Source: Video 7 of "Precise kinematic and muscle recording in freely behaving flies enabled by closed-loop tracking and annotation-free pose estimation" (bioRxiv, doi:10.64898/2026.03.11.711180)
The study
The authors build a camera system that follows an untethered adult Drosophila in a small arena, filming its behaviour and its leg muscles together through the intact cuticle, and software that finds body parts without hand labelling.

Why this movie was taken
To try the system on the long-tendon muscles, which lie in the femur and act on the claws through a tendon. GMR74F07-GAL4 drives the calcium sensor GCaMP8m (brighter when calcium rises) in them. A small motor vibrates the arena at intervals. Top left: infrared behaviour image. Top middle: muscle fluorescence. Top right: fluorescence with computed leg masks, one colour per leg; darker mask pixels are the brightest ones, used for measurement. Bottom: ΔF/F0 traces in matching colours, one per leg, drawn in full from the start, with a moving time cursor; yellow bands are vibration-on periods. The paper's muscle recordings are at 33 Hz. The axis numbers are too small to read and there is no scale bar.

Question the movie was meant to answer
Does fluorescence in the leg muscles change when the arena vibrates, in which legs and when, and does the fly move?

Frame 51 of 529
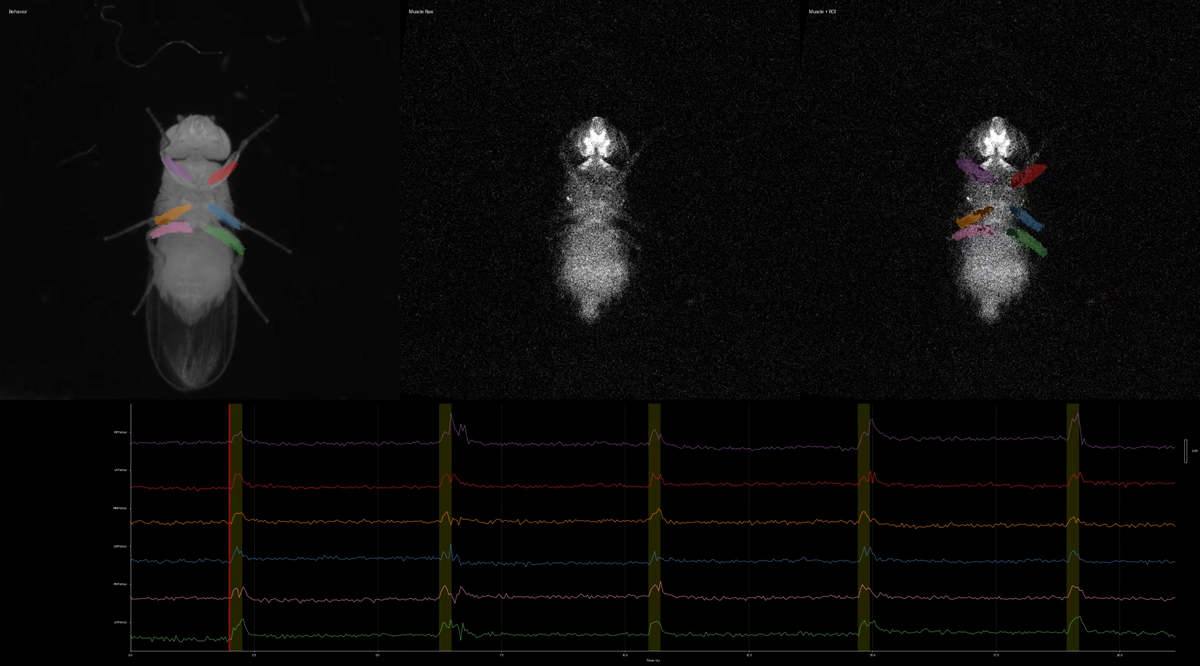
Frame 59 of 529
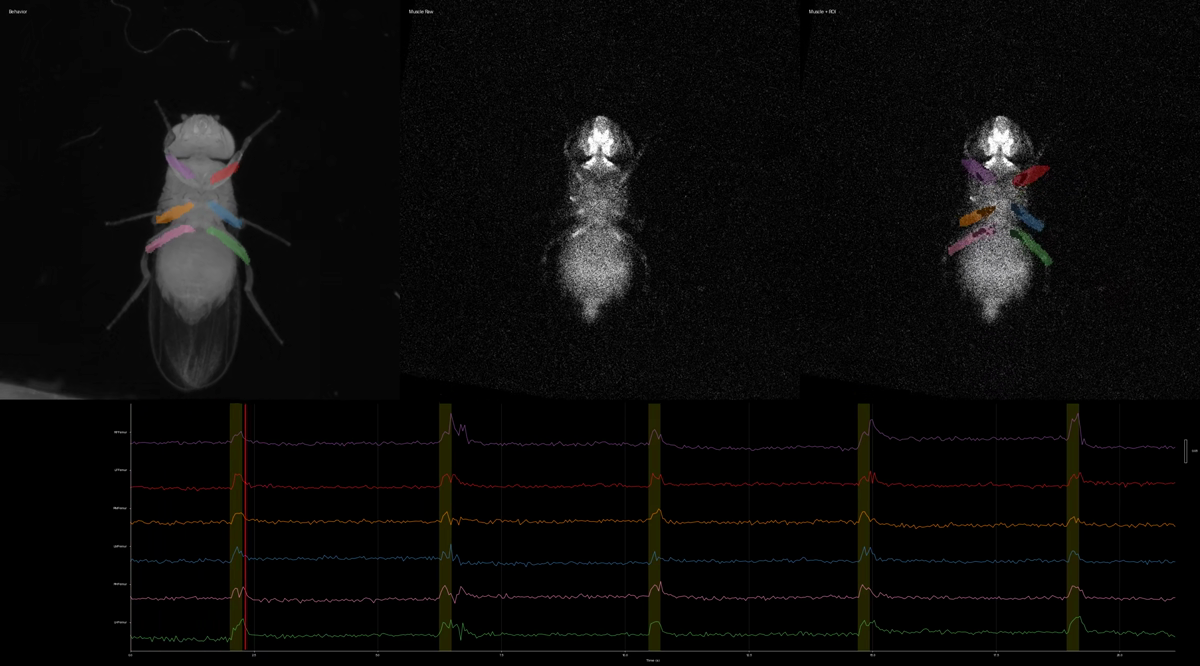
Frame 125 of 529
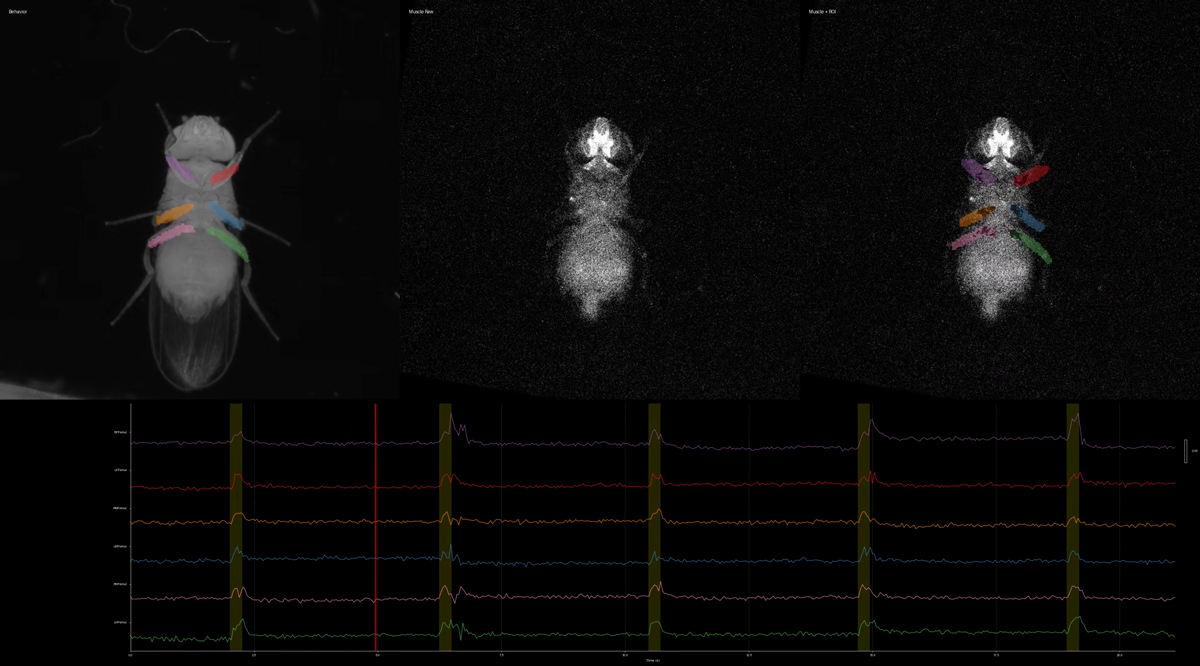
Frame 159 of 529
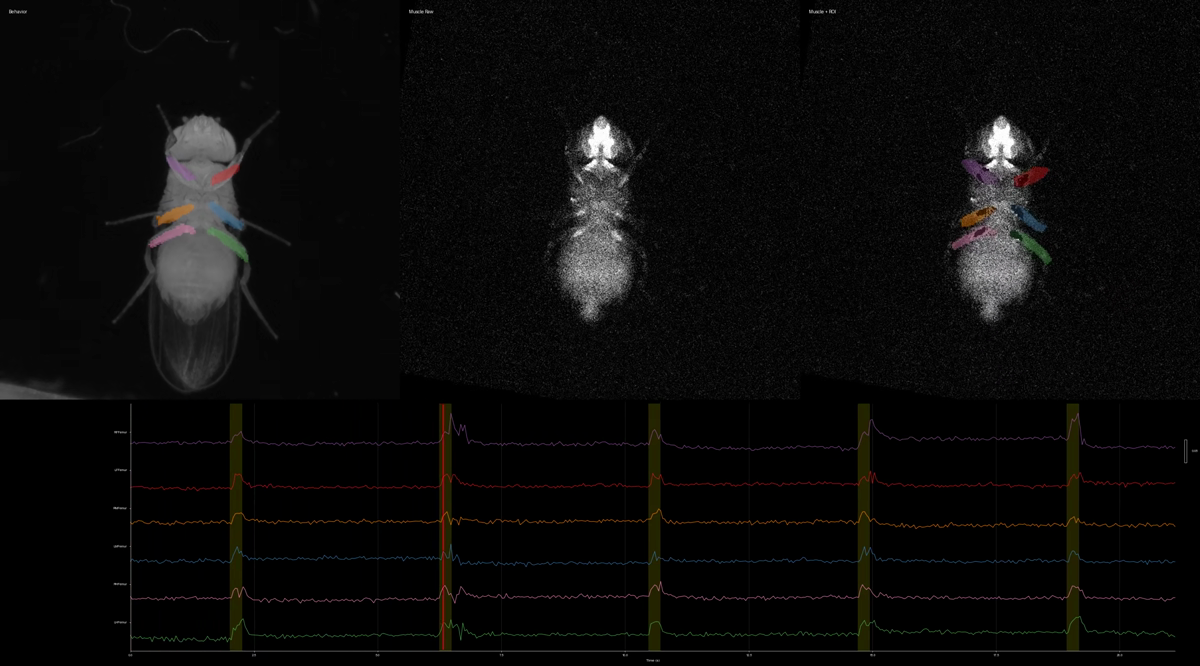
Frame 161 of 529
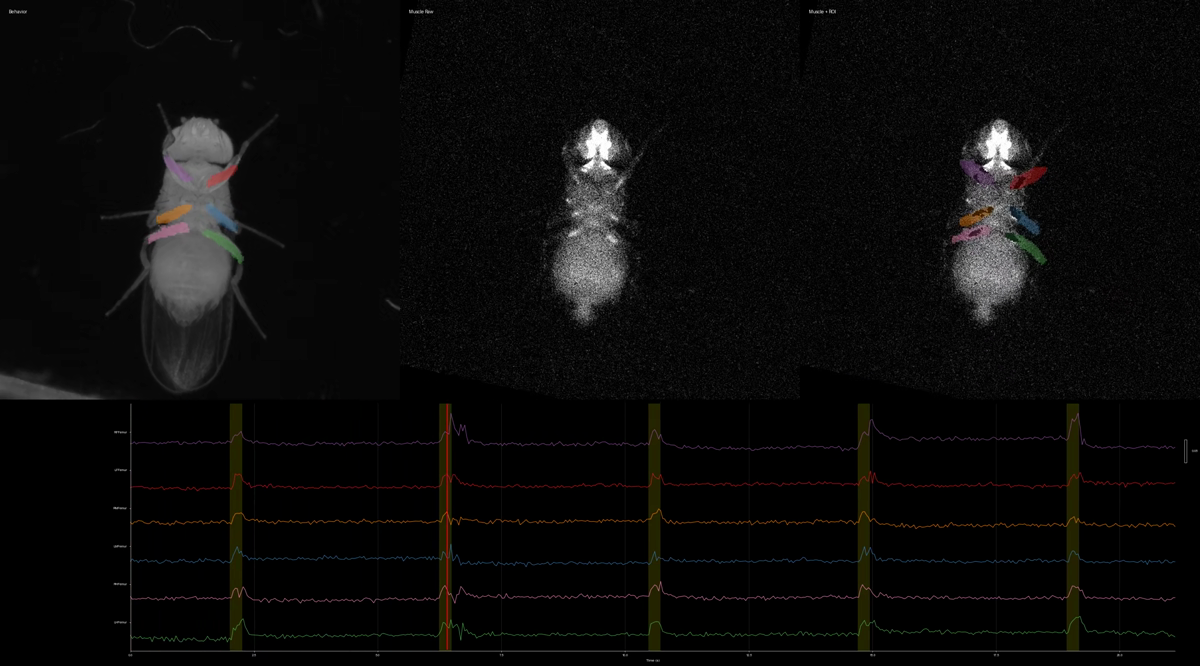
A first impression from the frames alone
A near-simultaneous six-leg claw-muscle calcium response precedes any step and does not visibly habituate. Seen: at all five vibrations the six traces rise within a few frames and patches appear at the femur bases while the feet are still planted (clear at 159, 371 and 477). Stepping comes later, or in the third response involves only one leg. Established: vibration excites femoral chordotonal club neurons, whose route to these motor neurons is indirect and weak. Inference: a broadcast grip command, with more gain than that wiring suggests, is separable from the variable stepping. A startle command from the brain or another mechanosensor could also provide it.

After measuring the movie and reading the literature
Shaking activates all six claw muscles before stepping
In one fly, each of five floor vibrations made the claw-pulling muscles of all six legs brighten almost together, about 0.04 to 0.16 s before any clear movement; the source paper already plots this response.

What is untested comes first. No sensory neuron was silenced, claw force was not measured, and the GFP control does not match the pulse length. Neither the cause nor a gripping function can be settled from these movies.

What is seen is a muscle response in one fly. Long-tendon muscles pull the claws, and at each of five floor vibrations the plotted fluorescence of all six legs rises: 30 of 30 leg-pulses within the first three frames of the band, with a spread of at most two frames. At 200 quiet time points the same rule never caught more than one leg. Raw pixels show patches at the leg bases but give lower counts: 27 of 30 in one measure, 25 of 30 in another, where the right front leg failed every time.

The response leads the movement. Clear displacement begins at frames 55, 160, 268, 372 and 478. All 30 trace onsets come 1-4 frames earlier, about 40-160 ms; in raw boxes 24 of 30 do. At the usual onset the legs have shifted 0.4 pixel or less in pulses 2-5; pulse 1 has tracking jitter and was judged by eye. Amplitude before movement stays at 0.017-0.019 dF/F0 across the five pulses.

The GFP fly argues against a motion artefact, but not perfectly. Only 1 of 24 leg-pulses meets the same early criterion and no pulse shows all six legs. Within 0.24 s, however, 8 of 24 do, up to four legs in one pulse, and moving patches change hind-leg boxes strongly. The early rise is therefore trustworthy; the later part, overlapping movement, is less so.

The interpretation is only partly supported. A shaking floor reaches every leg at once, so six local reflexes would look like one broadcast command. Brain startle and preparation for a step also remain. Every pulse was followed by movement, so separability rests on pulse 3, where six muscles responded and one leg clearly stepped. The 'more gain' claim has no support, as synaptic impact is not gain.

Most of this is in the paper: it describes the response, proposes gripping, plots these traces in Fig. 4a and four flies in Extended Data Fig. 5. A connectome study had proposed a weak indirect route from vibration sensors to these motor neurons. What is left is small: the order of muscle response and movement, and the fact that the fly moves in 5 of 5 pulses although the text says little to none.

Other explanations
Likelihoods overlap; 2-4 are compatible with real calcium.
1. Motion or focus artefact explaining the early rise: about 5-7%. Against: leg shift is 0.4 px or less at the usual onset in pulses 2-5; GFP 1 of 24. For: GFP traces reach threshold in 8 of 24 within 0.24 s (2, 4, 2, 0 legs per pulse), and GFP hind-leg boxes change by -51% to +81% when patches move. Movement can thus contaminate the later part of each response. GFP pulses last about 1 s, with other masks and brighter signal.
2. Six local reflexes to a stimulus reaching every leg at once: about 35%; predicts the same synchrony. Not separable at 40 ms.
3. Startle command from the brain, or antennal or other leg sensors: about 25%. Untested.
4. Preparation for a step or posture change instead of grip: about 30%. For: 5 of 5 pulses are followed by movement in 2-5 frames. Against: in pulse 3 (1 of 5) all six legs respond while only the right hind leg clearly steps.
5. Higher gain than wiring suggests: not supported; synaptic impact score is not gain and stimulus strength at the leg is unknown.

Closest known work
Nearest: the source preprint 10.64898/2026.03.11.711180 (opened): same fly, traces and grip hypothesis. Left as new: only the order (response before movement, 5 of 5 pulses, one fly), and flat pre-movement amplitude over five pulses.
PMC12048489 (opened): club axons connect indirectly and weakly to long-tendon motor neurons and might promote freezing; a wiring-based prediction, no vibration-evoked muscle recording found in the passages read.
PMC8665017 (opened): 9Ba and 10Ba neurons pool club vibration input across legs; no claw-muscle output in passages read.
PMC7752136 (opened): activating 10Ba neurons pauses walking, without reflexive leg movements.
PMC13384506 (opened): serial long-tendon motor neuron sets; nothing on vibration in passages read.
PMC8445324 (not opened, abstract): leg neurons sense substrate vibration during courtship.

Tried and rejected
Masks recovered from overlay colours: areas jump and the abdomen control changes by up to 22% with movement; not used. Fixed boxes fail for RF pulse 5 and LF pulses 4-5. A top-hat search box fails for RF in 5 of 5. First GFP boxes missed the LF patch; recentred, LF changes -6 to +1%, but recentred hind-leg boxes change -51 to +81% and are unusable as a no-change test. GFP is every second frame in pixels. My first draft miscounted the fixed-box result as 26 of 30; it is 27 of 30. It used amplitudes overlapping movement for habituation; the pre-movement measure replaces them. General non-habituation is not claimed: ED Fig. 5 does not order trials.

